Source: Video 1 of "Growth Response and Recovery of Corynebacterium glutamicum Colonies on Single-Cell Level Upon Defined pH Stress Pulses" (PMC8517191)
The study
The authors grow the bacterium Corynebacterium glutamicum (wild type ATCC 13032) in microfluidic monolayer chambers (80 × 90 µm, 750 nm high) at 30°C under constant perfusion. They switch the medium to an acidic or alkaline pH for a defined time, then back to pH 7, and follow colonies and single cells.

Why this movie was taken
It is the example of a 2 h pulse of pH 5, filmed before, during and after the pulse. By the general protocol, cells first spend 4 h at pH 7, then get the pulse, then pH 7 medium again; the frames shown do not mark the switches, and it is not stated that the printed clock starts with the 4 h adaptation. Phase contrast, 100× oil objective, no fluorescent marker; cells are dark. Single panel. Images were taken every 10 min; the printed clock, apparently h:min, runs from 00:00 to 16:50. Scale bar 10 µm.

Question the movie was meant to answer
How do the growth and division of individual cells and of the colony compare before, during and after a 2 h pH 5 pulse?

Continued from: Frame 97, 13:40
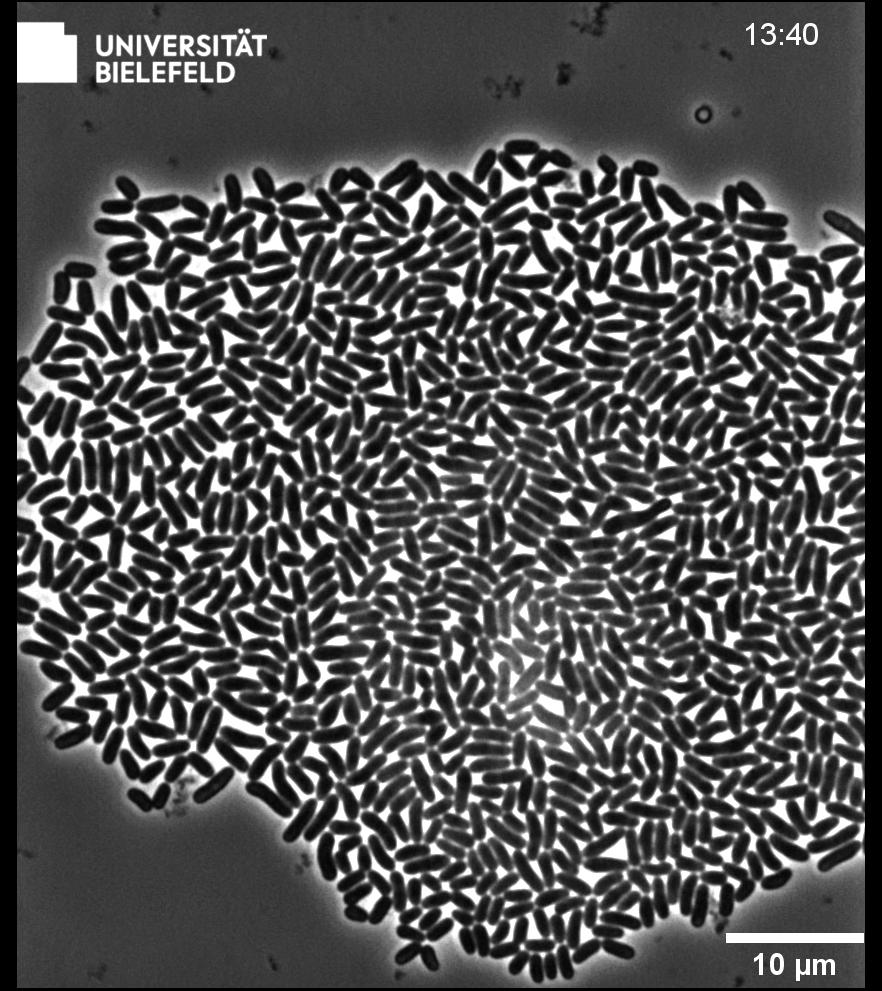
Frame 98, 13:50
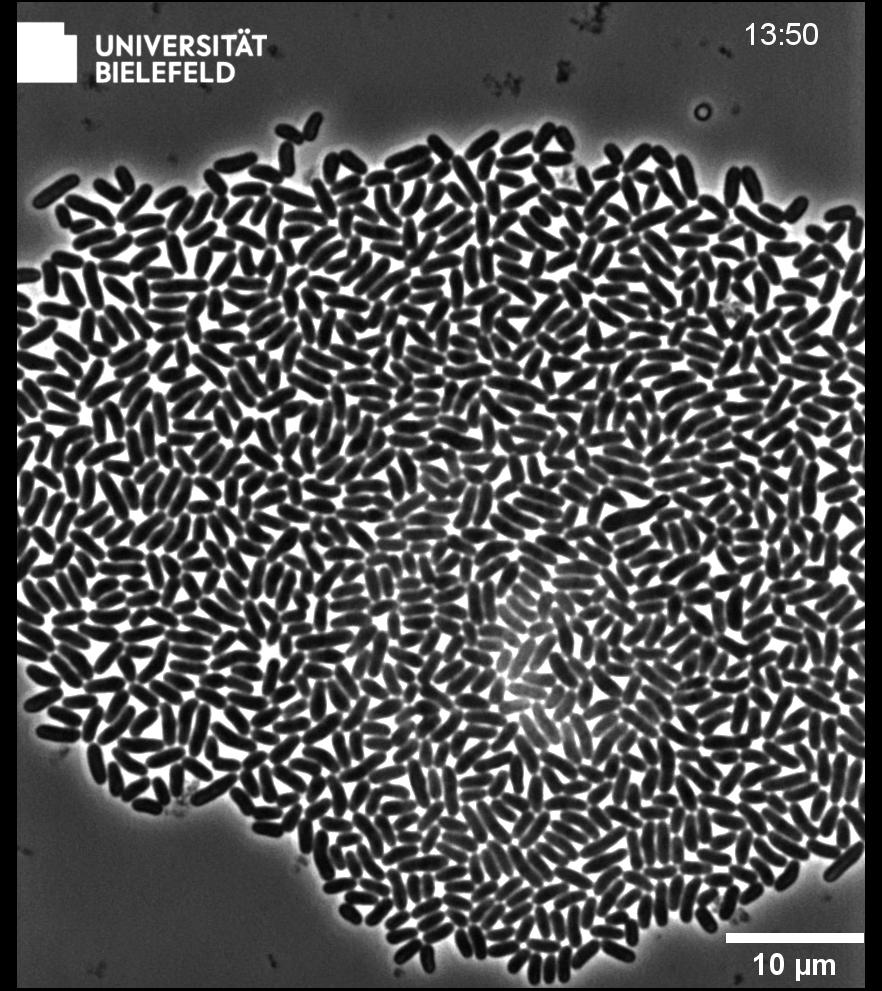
The colony still grows at full pace, and its push is released mostly through the free upper corner. The front there advances about 4 µm in 10 min, far more than one cell's elongation could produce, so it must sum growth from many cells behind it. One long rod already lies slightly detached ahead of it. The upper rim moves 1 to 2 µm, and an angled pair now projects beyond it, consistent with a recent snapping division.

The lower rim still hardly moves at its tip, but the bay beside it starts to fill. A rod about 3.5 µm long on its edge is apparently replaced by two shorter, angled cells, so it probably divided. Nearly the whole flank now meets the imaged edge, so visible area can no longer give a reliable doubling time.

The roughly 5 µm rod remains undivided and no longer after 110 min, and looks club-shaped, thick at one end and tapered toward its narrow tip. That suggests abnormal pole growth or failed separation, though an overlapping cell is not excluded.

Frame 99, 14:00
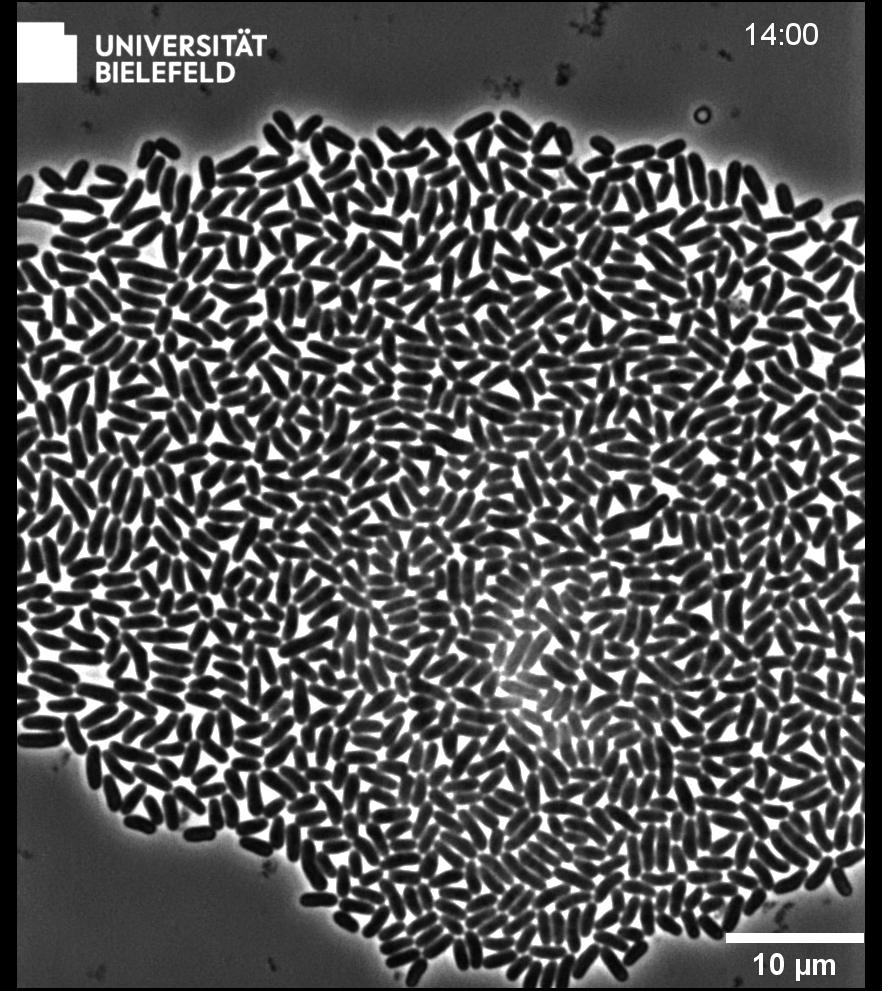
The colony keeps growing, and in the last ten minutes its accumulated push has carried the free upper corner to the imaged edge. Displacement rises toward that corner: a recognisable stack of parallel rods behind it moves about 2.4 µm with its order preserved, while a V-shaped pair at the front moves nearly 4 µm. The whole sheet is therefore being pushed from behind, and the recess beside the corner is almost closed.

The resistant lower side also yields. The bay advances about 2 to 2.5 µm and grows shallower, though the lower tip moves only about 1 µm. Farther along this rim, a rod about 3.5 µm long is apparently replaced by shorter, angled cells, so it probably divided by snapping.

The club-shaped rod remains about 5 µm long and undivided after 120 min, about 1.3 doubling times. It lies where cells barely move, so its fixed position alone says little; its constant length is the evidence for arrest.

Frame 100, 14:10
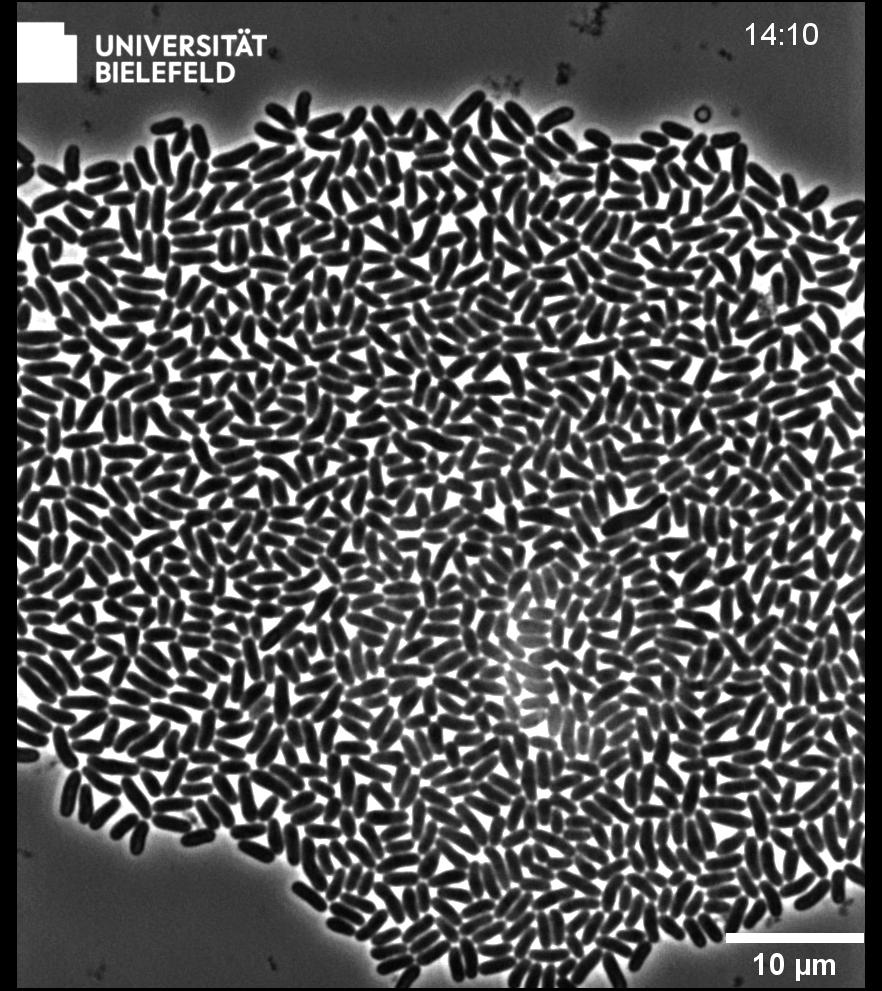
The sheet continues to grow, and its rim yields in steps that shift from place to place. The bay on the lower side advanced in the previous interval; now cells along its middle barely move. The shoulder beside it instead swings outward by about 2 to 2.5 µm, its cells fanned along the rim. This supports intermittent slipping under a steady push better than local changes in growth rate, although one interval cannot exclude the latter. The upper rim rises 1 to 1.5 µm, partly as edge cells pivot, so new angles there need not mean new divisions.

A grainy clump of chamber debris, which the colony engulfed earlier as it spread, is carried about 2 µm toward the nearby imaged edge. As it cannot grow itself, it reports passive transport by its dividing neighbours.

The club-shaped rod remains little more than 5 µm long and undivided after 130 min, nearly one and a half doubling times. Most other cells stay short and dark, with no new sign of widespread acid damage.

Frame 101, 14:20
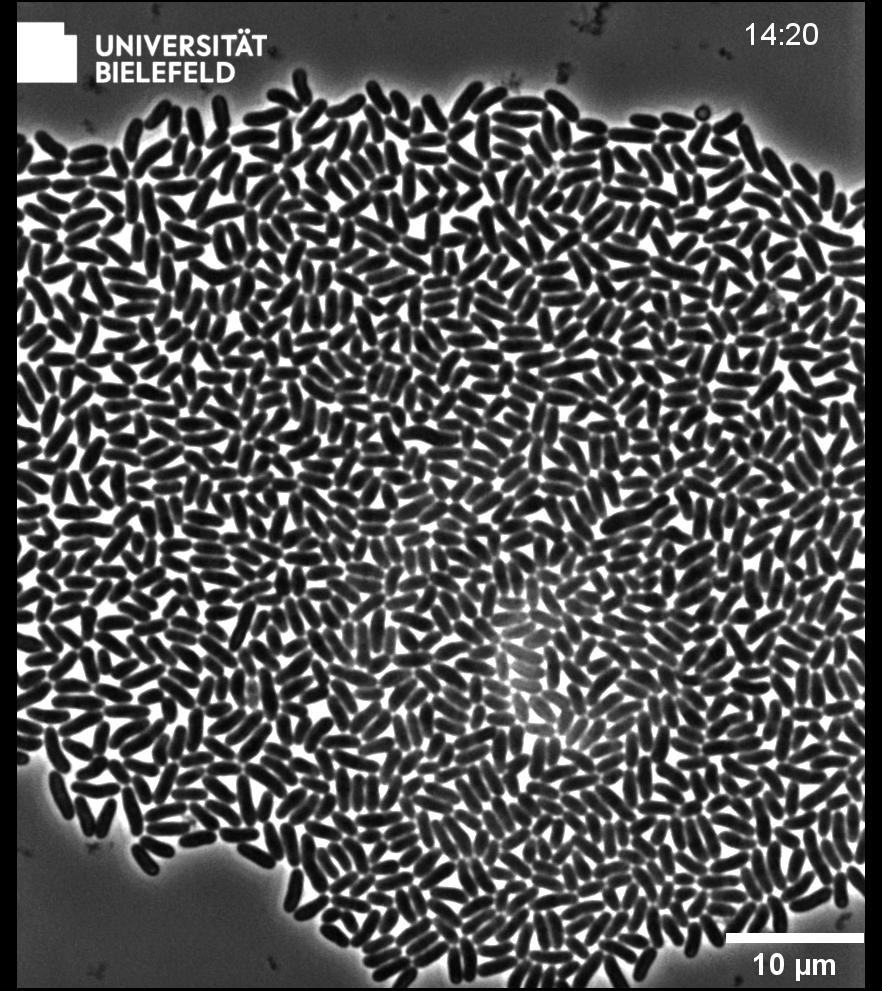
The colony keeps growing, and its push now closes the last open spaces inside the layer at the crowded upper corner. Two clear voids near the imaged edge at 14:10 are filled by 14:20, and the rim above them rises about 1.5 µm. Recognisable neighbours behind them, including two upright parallel rods, a short side-by-side pair and a bent rod, shift only about 0.5 to 0.8 µm and mostly keep their relative order. Cells probably slid, pivoted and elongated into the free space, the easiest outlet for accumulated growth. A horizontal stack beside those rods is partly rearranged, perhaps by a division that cannot be traced reliably.

The lower tip also yields, with cells pivoting outward, while two rods on the nearby rim stay put, again fitting local slipping.

Far from the pale patch, the small rod that stopped growing during the acid and turned pale around 09:20 is still present, about 2 µm long, undivided and now grainy. It has probably lost cytoplasmic density without bursting, and its failure to resume growth dates from the pulse. The club-shaped rod remains undivided after 140 min.

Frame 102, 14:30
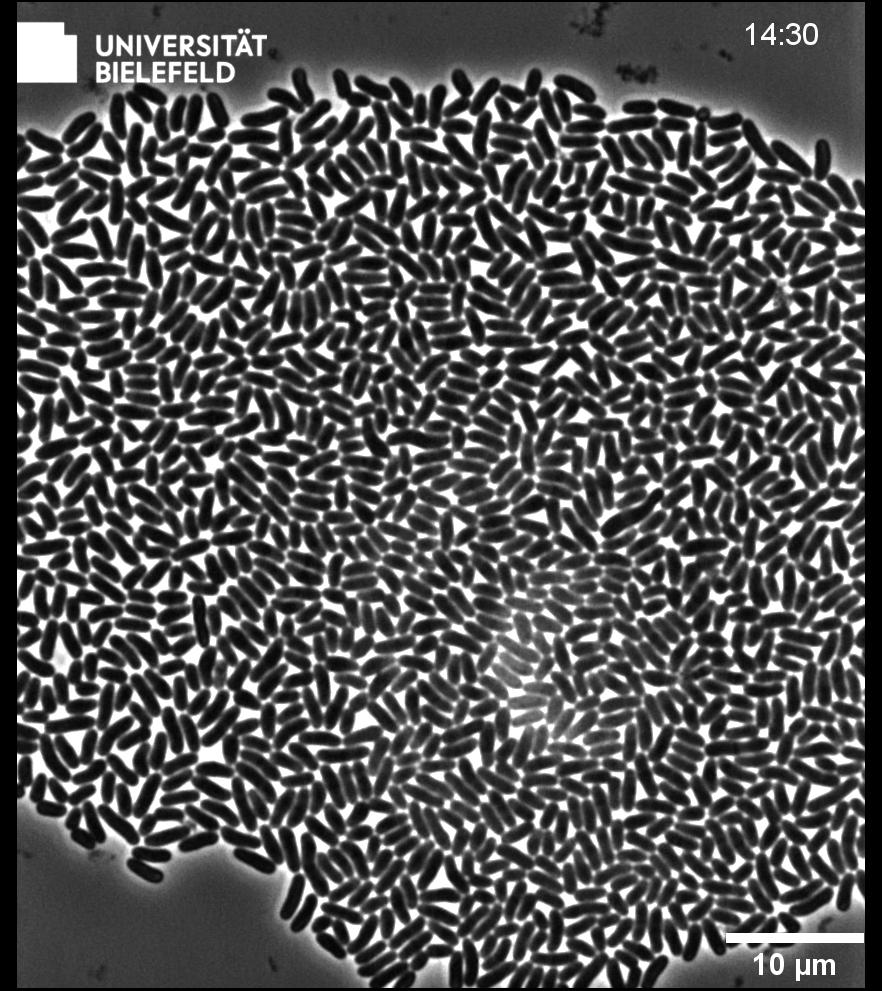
The colony keeps growing, and its summed push now drains mostly past the pale, grainy cell toward the nearby flank and imaged edge. A stack of upright parallel rods nearer the colony centre keeps its order and shifts only about 0.8 µm, the pale cell moves about 2.5 µm, and a slim, dark rod beyond it moves about 3 µm and pivots by roughly 30°. This gradient again fits growth accumulating across the layer. The lower rim at that flank also advances by about 3 µm, while two rods on the adjoining bay's edge barely move.

The pale cell stays pale and grainy while displaced, so its paleness belongs to the cell and is not the fixed optical patch. It has not grown in the 8.5 h since the acid ended, which makes lasting acid injury with loss of cytoplasmic density the most likely reading, although no rupture is seen. The slim rod has not grown either: it was about 4.1 µm long at 13:40 and is about 3.9 µm now, so it looks newly arrested rather than merely slow.

The club-shaped rod remains undivided and little more than 5 µm long after 150 min, more than one and a half doubling times.

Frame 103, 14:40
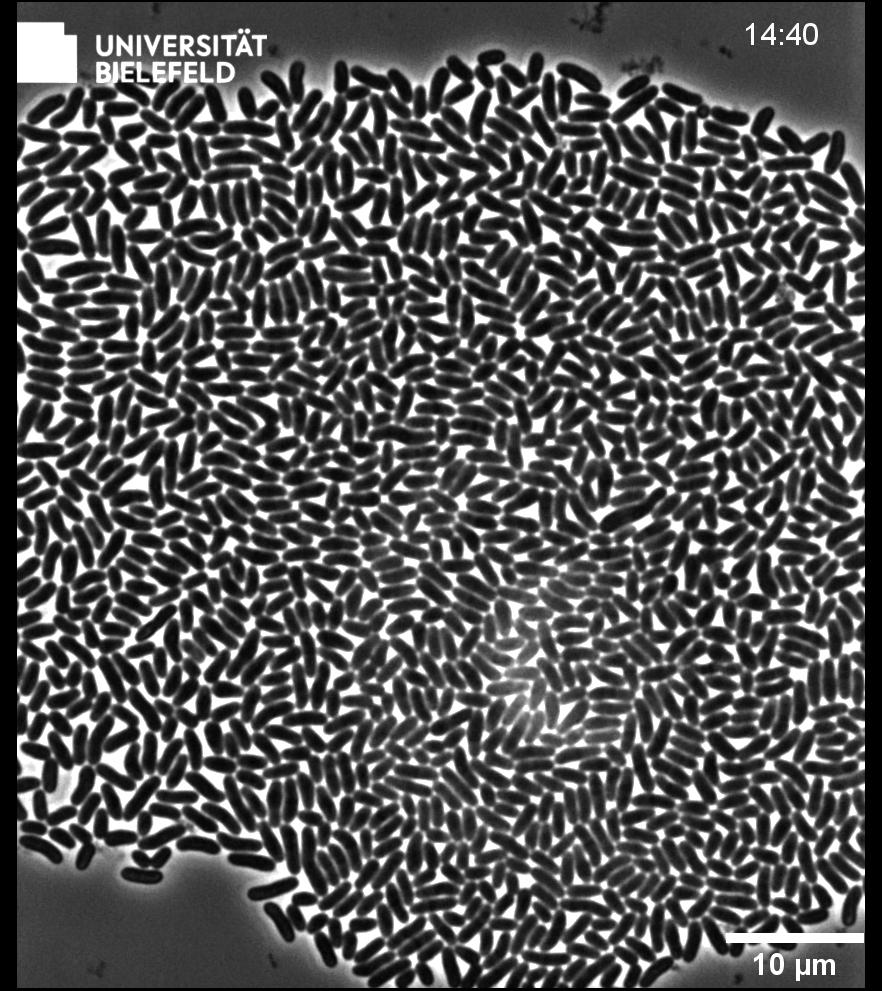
The colony keeps growing, and the push toward the crowded flank now spills past the imaged edge and around its lower end. The rim there advances roughly 4 µm while the rods lining the neighbouring bay stay almost in place. Its outer cells spread faster than others fill in behind, enclosing a pocket of open medium. At the lower tip, a single short rod is apparently replaced by a small V-shaped pair, consistent with another snapping division.

The slim, dark rod is carried more than 3 µm outward and turns by about 50°. Shear between moving neighbours can explain its turning, but its own growth has ceased: over the past hour it has shortened from about 4.1 to 3.8 µm, while a typical cell would have grown by more than half. Slight shrinkage suggests lost turgor or cytoplasm. The pale cell moves about 2.4 µm and also turns. It remains grainy but keeps its outline, so damage is likely, but there is no lysis.

The club-shaped rod, in the nearly still region, is undivided after 160 min.

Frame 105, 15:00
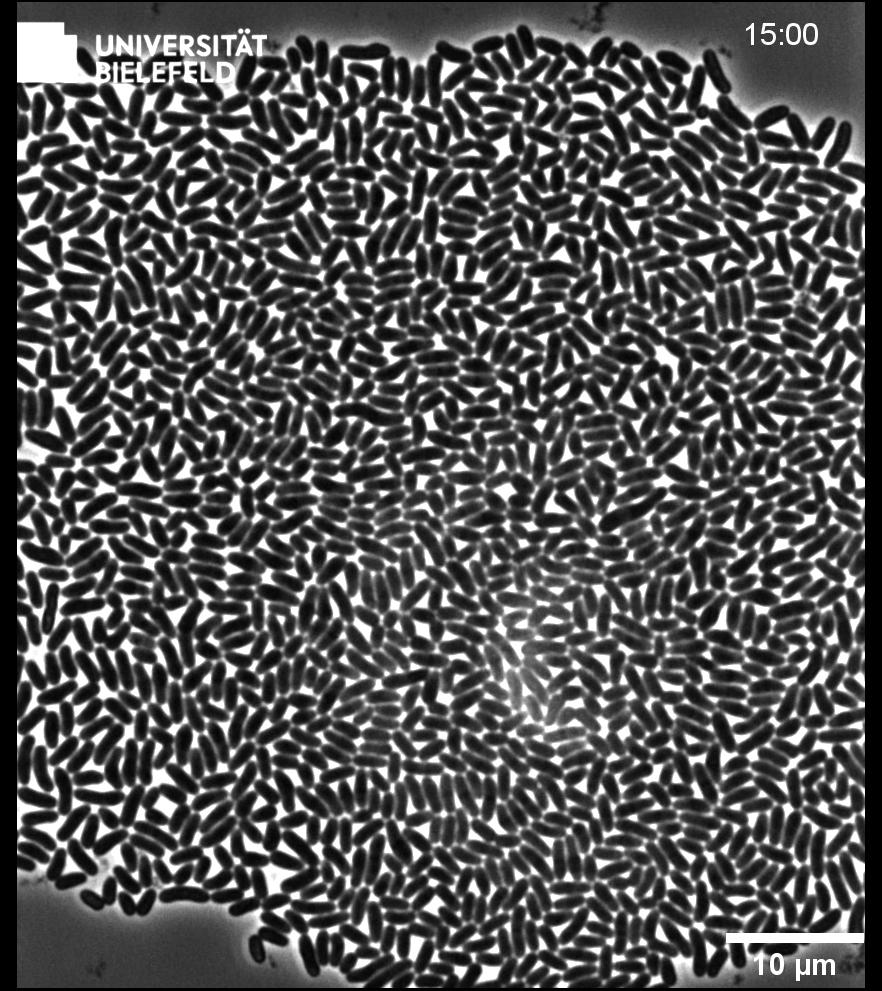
The colony keeps growing at its recovered pace, closing the pocket on the crowded flank's lower side by 14:50 as cells behind move in. The rim there then bulges a further 2 to 3 µm. Division continues beside it: by 14:50, a rod about 3.5 µm long on the bay's edge is replaced by two shorter, sharply angled cells, and another rim rod is probably replaced by a similar pair. Both fit snapping division. The upper rim rises about 1.5 to 2 µm.

The slim rod is carried nearly 8 µm, about 4 µm per frame, toward the imaged edge, and now shows a paler interior within a dark outline. It remains undivided at about 3.8 µm, no longer than at 13:40, nearly one doubling time ago. It resembles the outer cell of the isolated pair, which also became pale inside a dark outline after it stopped growing, so lost cytoplasmic density probably accompanies arrest. The small pale rod is still recognisable among dark neighbours, undivided and unburst.

The club-shaped rod remains undivided at little more than 5 µm after 180 min, roughly two doubling times, making sustained arrest the strongest reading.

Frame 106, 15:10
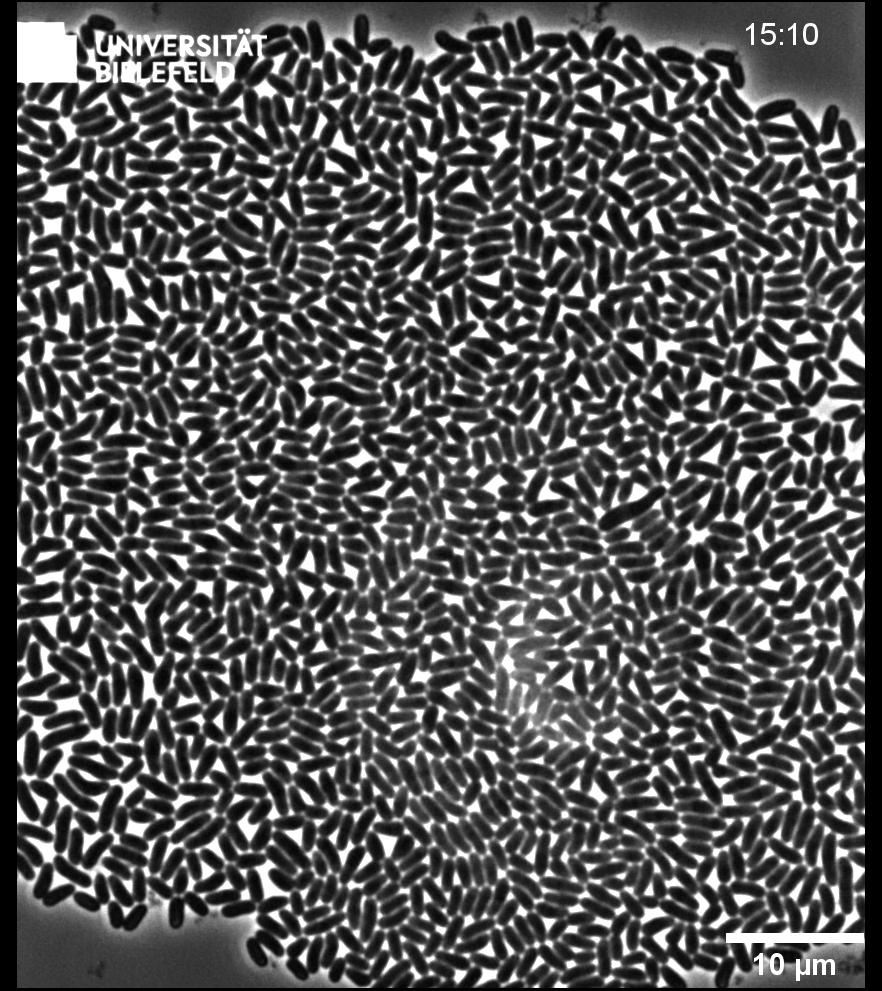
The colony keeps growing at its recovered pace, and several rim cells finish a division cycle within this interval. At one upper corner, a rod about 3 µm long becomes a sharply angled pair. Rods of roughly 3.5 µm on the upper rim and along the lower bay are each apparently replaced by shorter, angled cells. With space beside them, rim daughters can swing apart freely, as expected when the outer envelope tears abruptly.

The push toward the crowded flank continues: an angled group partway out moves about 2.5 µm with its arrangement largely kept, while cells around the club-shaped rod barely shift. The slim, pale-centred rod is gone from view. It lay only 2 to 3 µm from the imaged edge and was moving about 4 µm per frame, so it was probably carried out, and its absence is no evidence of lysis.

The club-shaped rod remains undivided at about 5 µm after 190 min, while its neighbours stay short and dark.

